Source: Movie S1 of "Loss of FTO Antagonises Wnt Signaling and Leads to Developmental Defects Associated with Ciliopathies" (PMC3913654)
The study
The authors knock down fto in zebrafish embryos with morpholinos, and use Fto knockout mice and mammalian cells, to ask what the gene does in development, Wnt signalling and cilia.

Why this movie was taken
It is the control recording for an assay of fluid movement in Kupffer's vesicle, a ciliated organ of the early zebrafish embryo needed for left-right asymmetry. Beads are placed in the vesicle of a control embryo (no fto morpholino) at 12 hours post-fertilisation and filmed; their path and speed are then tracked in ImageJ. A companion movie shows an fto morphant. The view is a single greyscale panel that looks like transmitted light. The paper calls the beads fluorescent, but no separate fluorescence colour is seen in the two frames checked. The caption says the movement is shown in real time; frame interval and scale are not given, and there is no printed clock or scale bar. There are 101 frames.

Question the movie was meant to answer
Do beads inside the vesicle of a control embryo move, and if so along what path and how fast?

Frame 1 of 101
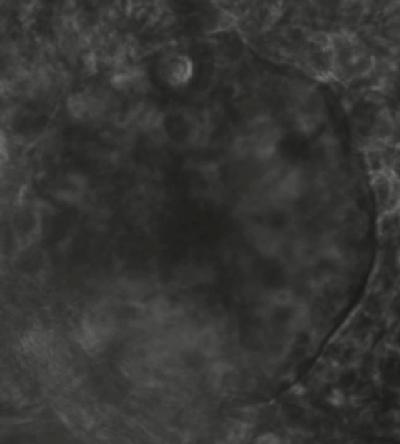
Kupffer's vesicle is a transient, fluid-filled organ at the tail end of the zebrafish embryo, enclosed by an epithelium derived from dorsal forerunner cells. In other work, these cells secrete ions, with water following, to inflate the lumen, and most extend one motile cilium into it. The cilia are tilted and rotate, so together they drive a directional circulation, counterclockwise when viewed dorsally (PMC4980428). A flow-dependent process lowers the Nodal antagonist dand5 on the left (PMC8047213), allowing Nodal signalling in the left lateral plate mesoderm and so setting heart and gut sidedness. Beads carried by the fluid report this flow; the control embryo sets the baseline for judging whether losing fto impairs it.

Here the vesicle has already inflated: a broad, fairly smooth lumen meets its lining along a sharp, curved boundary on one side, with textured cells and tissue packed beyond it. The opposite boundary is less distinct, probably because it curves out of focus. The large, round, refractile body near the lumen's edge is more likely a cell or granule than a tracer. Better bead candidates are a faint bright point just inside the focused wall and a small ring-like body beside it, both far smaller. The cilia are not resolved, and a single frame cannot show flow, so their activity must be inferred from whether such small bodies travel.

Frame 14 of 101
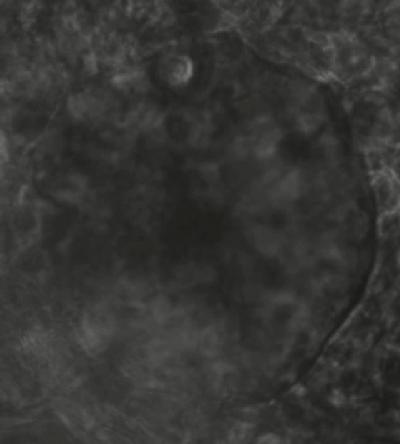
The vesicle's fluid is already circulating: a small bead rides along the inside of the sharply focused wall toward the refractile body's side of the lumen, counterclockwise in this view. It covers about a fifth of the lumen's diameter in 13 frames, roughly 1.6% of a diameter per frame, while the wall and surrounding tissue barely shift, so the fluid is carrying it rather than embryo drift. Cilia beating on the lining are the expected motor, though none is resolved. The bead fades and returns along the way, probably because it moves slightly above and below focus.

A second small body behaves quite differently. It hops about within a tiny patch of lumen near the wall, changing place nearly every frame but never leaving. It may be a bead or debris held on a beating cilium, a guess these frames cannot confirm. The large refractile body stays in place, so it is probably a cell or granule attached to the edge or outside the fluid.

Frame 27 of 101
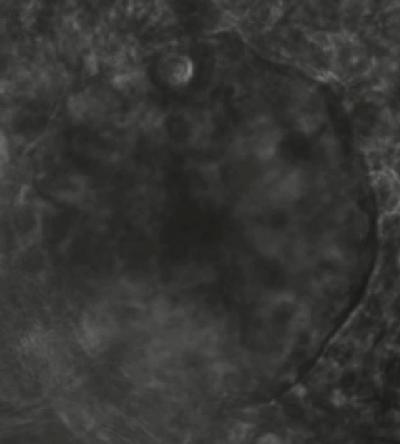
Circulation carries the first bead off the focused wall and around the refractile body's side of the lumen, still counterclockwise in this view, at about 2% of a lumen diameter per frame. It is last clear at frame 22, turning inward, then becomes too faint to follow with confidence. A curved path that follows the wall and then leaves it fits one large vortex filling the vesicle.

A second, blurred bead is now evident on the opposite side of the lumen from that turn. It creeps at first, then heads toward the focused wall and quickens by frames 26 and 27. It and the first bead are present together, so at least two tracers are moving in the same sense. Its blur suggests it is out of the focal plane, where flow may be slower.

The hopping body stays in its patch. The soft mottling across the lumen also holds its pattern while beads move past, so it probably comes from out-of-focus cells of the roof or floor rather than from suspended material.

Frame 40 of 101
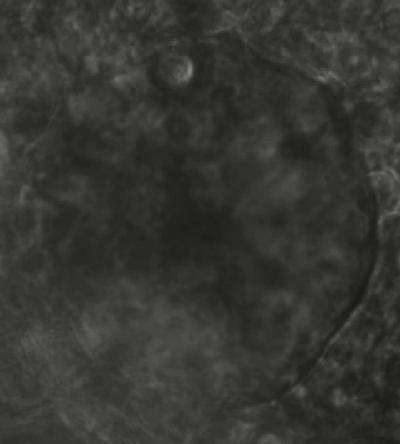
The second bead crosses the lumen toward the focused wall, extending the same counterclockwise circulation, and comes into sharper focus as it goes. It slows on the way, from about 2.3% to 0.9% of a lumen diameter per frame, as it nears the hopping body's patch. The flow is therefore uneven around the vesicle, although a bead moving in depth would also appear to slow in this plane.

Across the lumen, a faint point appears around frames 30 to 32 beyond the turn where the first bead was lost, about where steady travel would have brought it. It is probably the same bead. Another weak point at the refractile body's side in frames 39 and 40 moves the same way, but is too brief to count.

The ring-like patch near the focused wall that sharpens and softens is the hopping body. It jumps by more than its own width between most frames and returns, which fits something whirled in place by a cilium better than a freely carried bead.

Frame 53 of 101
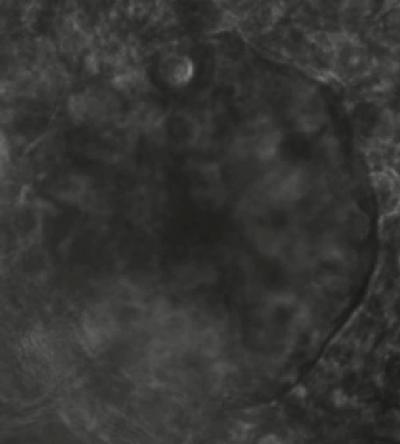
The second bead rounds the hopping body and turns up along the focused wall, so the circulation repeats itself: at frame 51 it passes almost exactly where the first bead was at frame 1. Two beads taking the same route point to a steady vortex rather than random drift. The bead nearly stalls at the turn around frames 43 to 46, then moves along the wall at about 1.8% of a lumen diameter per frame, close to the first bead's pace there.

Its change from dark to bright as it turns suggests that it passes through the focal plane, so some of the apparent stall may be movement in depth. The wall and surrounding cells move far too little to account for the track.

The hopping body stays in its small patch as the bead passes close beside it. That contrast argues that the body is held there, since free fluid next to it is carrying a similar-sized particle away.

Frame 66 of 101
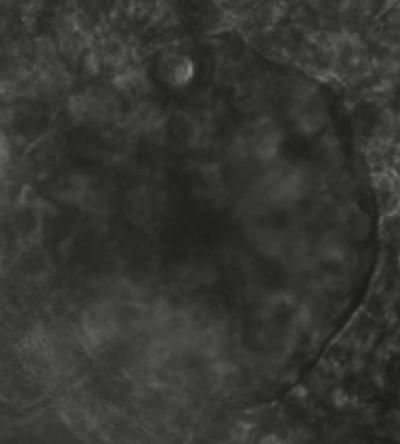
The bead continues along the focused wall, as cilia-driven circulation predicts, and follows the wall's curve before bending inward on the refractile body's side. It averages about 2.3% of a lumen diameter per frame and reaches about 3% around frames 58 to 62. It passes the rounded patch that rests against the wall without dislodging it, so that patch is probably a lining cell bulging inward or lying just out of focus.

The bead alternates between bright, dark and nearly invisible, which explains why it is hard to follow by eye; its path remains continuous, as isolated noise would not. It runs nearly parallel to the first bead's path, slightly closer to the wall.

The hopping body and refractile body remain in their places. The wall and tissue creep only slightly, so fluid movement is far faster than any movement of the tissue.

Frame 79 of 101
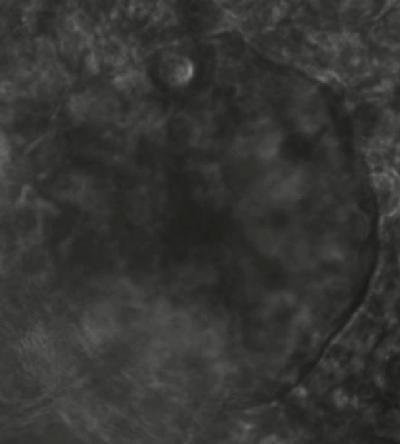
The vesicle's flow sweeps the bead away from the focused wall and across the lumen on the refractile body's side, still counterclockwise in this view. This is its fastest stretch, about 3.3% of a lumen diameter per frame, before it slows to about a third of that by frames 76 to 79 as it turns inward. In other work, wild-type flow is strongest in the anterior dorsal region, where cilia are most densely clustered (PMC8047213). The fast arc could be that region, but the embryo's orientation is not given, and movement in depth could also shorten the visible steps.

The bead arrives near where the first bead was probably last seen, after a similar number of frames along the same route. That agreement supports a steady circulation.

The rounded patch on the focused wall looks crisper in almost the same spot, which fits a lining cell coming into focus. The refractile body is left behind by fluid passing on its side of the lumen, so it is very unlikely to be drifting freely.

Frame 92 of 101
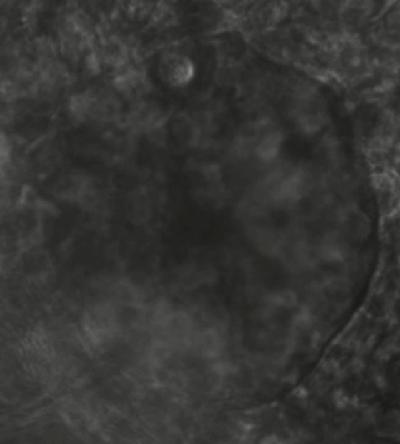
The circulating bead slows and bends back into the lumen, away from the refractile body's side, and is last clear at frame 82. It has then completed about three-quarters of a circuit since frame 26. Its fading probably means that it leaves the focal plane, since the blurred second bead early in the movie also moved slowly on this side of the vortex. Fluid in the interior may be slower, but a bead sinking or rising would look the same.

The hopping body persists beside the focused wall after the tracer has gone, so something is still driving it. Its jumps occur too close to the frame rate to give a beat frequency.

The wall patch holds its place and stays crisp, again fitting a lining cell. The still-looking wall says little about inflation: in other work the lumen expands over hours, so a recording of probably a few seconds would look still even if the vesicle were growing.

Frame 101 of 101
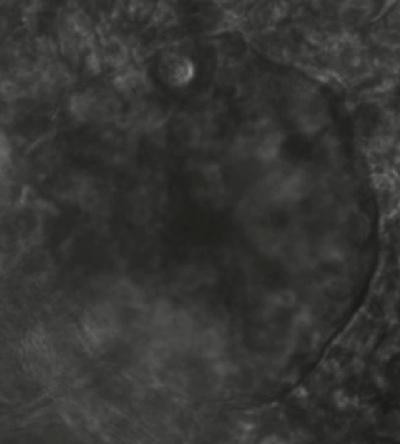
Kupffer's vesicle ends the recording with no travelling bead that I can follow with confidence, probably because the tracer has left focus rather than because flow has stopped. The hopping body is still jumping within its patch. The small ring-like outline seen within the lumen is this body at one of its positions, so it is neither a bead newly entering focus nor a fixed roof or floor cell.

Across the movie, the control does give a bead path: two beads travelled counterclockwise in this view, along the focused wall and around the refractile body's side, and one completed about three-quarters of a circuit. Its speed averaged about 2% of a lumen diameter per frame, slower on some stretches and about 3% at its fastest. The missing frame interval and scale prevent conversion to micrometres per second. The cilia remain unresolved, but a repeated, one-way path is what their combined beating should produce, so this control can serve as a baseline for the route of flow.

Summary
Kupffer's vesicle is a fluid-filled organ lined by epithelium. In other work, ion and water transport inflates it, and tilted motile cilia circulate its fluid, leading to left-sided Nodal signalling. Beads should report that circulation.

In this control embryo at 12 hours post-fertilisation, the vesicle is already inflated at frame 1, and its fluid circulates. One small bead runs along the focused wall from frame 1 and turns inward on the refractile body's side by frame 22. A second, at first blurred, crosses toward the focused wall from about frame 26, passes the first bead's starting place at frame 51, follows the same route, and is last clear at frame 82. A third small body hops in place beside the wall throughout. The large refractile body is probably a cell or granule, not a tracer.

The wall and tissue creep steadily by about 1% of the lumen's diameter or less over the movie, far too little to explain the bead tracks. Elapsed time is unknown, because the frame interval is not given, and the cilia are unresolved.

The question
Yes, beads move, along a curved path that is counterclockwise in this view. The clearest bead completes about three-quarters of a circuit between frames 26 and 82, travelling about 1.1 lumen diameters. Its mean speed is about 2% of a diameter per frame, about 1% near the turn beside the hopping body (frames 34 to 46) and about 3% on the refractile body's side (frames 67 to 76). These are speeds in the image plane, and the diameter is estimated from the focused wall, so they are approximate. They cannot be turned into micrometres per second without scale and frame interval; other work reports about 10 micrometres per second in wild-type vesicles (PMC5383854, PMC8047213). The direction matches the dorsal-view circulation reported elsewhere (PMC4980428), provided this is a dorsal view, which is not stated. In the companion fto morphant movie a body also circulates in the same sense, with smaller steps per frame relative to its lumen late in that recording, but the two cannot be compared for speed without frame intervals.

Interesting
First, a bead-sized body beside the focused wall jumps by about 2 to 3% of the lumen diameter between most frames, yet never leaves its patch, even as a free bead passes close by. I am confident that it moves in place, but not of the cause: it could be a bead or debris held on a beating cilium, or be trapped in a local eddy. Filming much faster than the beat, with labelled cilia, would tell.

Second, the circulating bead speeds up and slows down around the vesicle. Uneven cilium density could cause this, as other work finds faster flow in the anterior dorsal region (PMC8047213), but movement in depth would also shorten visible steps. Confidence is moderate for the pattern and low for the cause. Volume imaging of many beads in an embryo of known orientation would separate these.

Third, the rounded patch against the focused wall sharpens gradually while the cells outside slowly change texture, and the wall shifts slightly more than the tissue around it. Slow focus change and embryo drift could explain all three, as could tissue deformation; tissue beyond the opposite edge shifts in the same direction, toward the lumen, which argues against simple expansion. Confidence is low. Labelled membranes and volume imaging would test it.

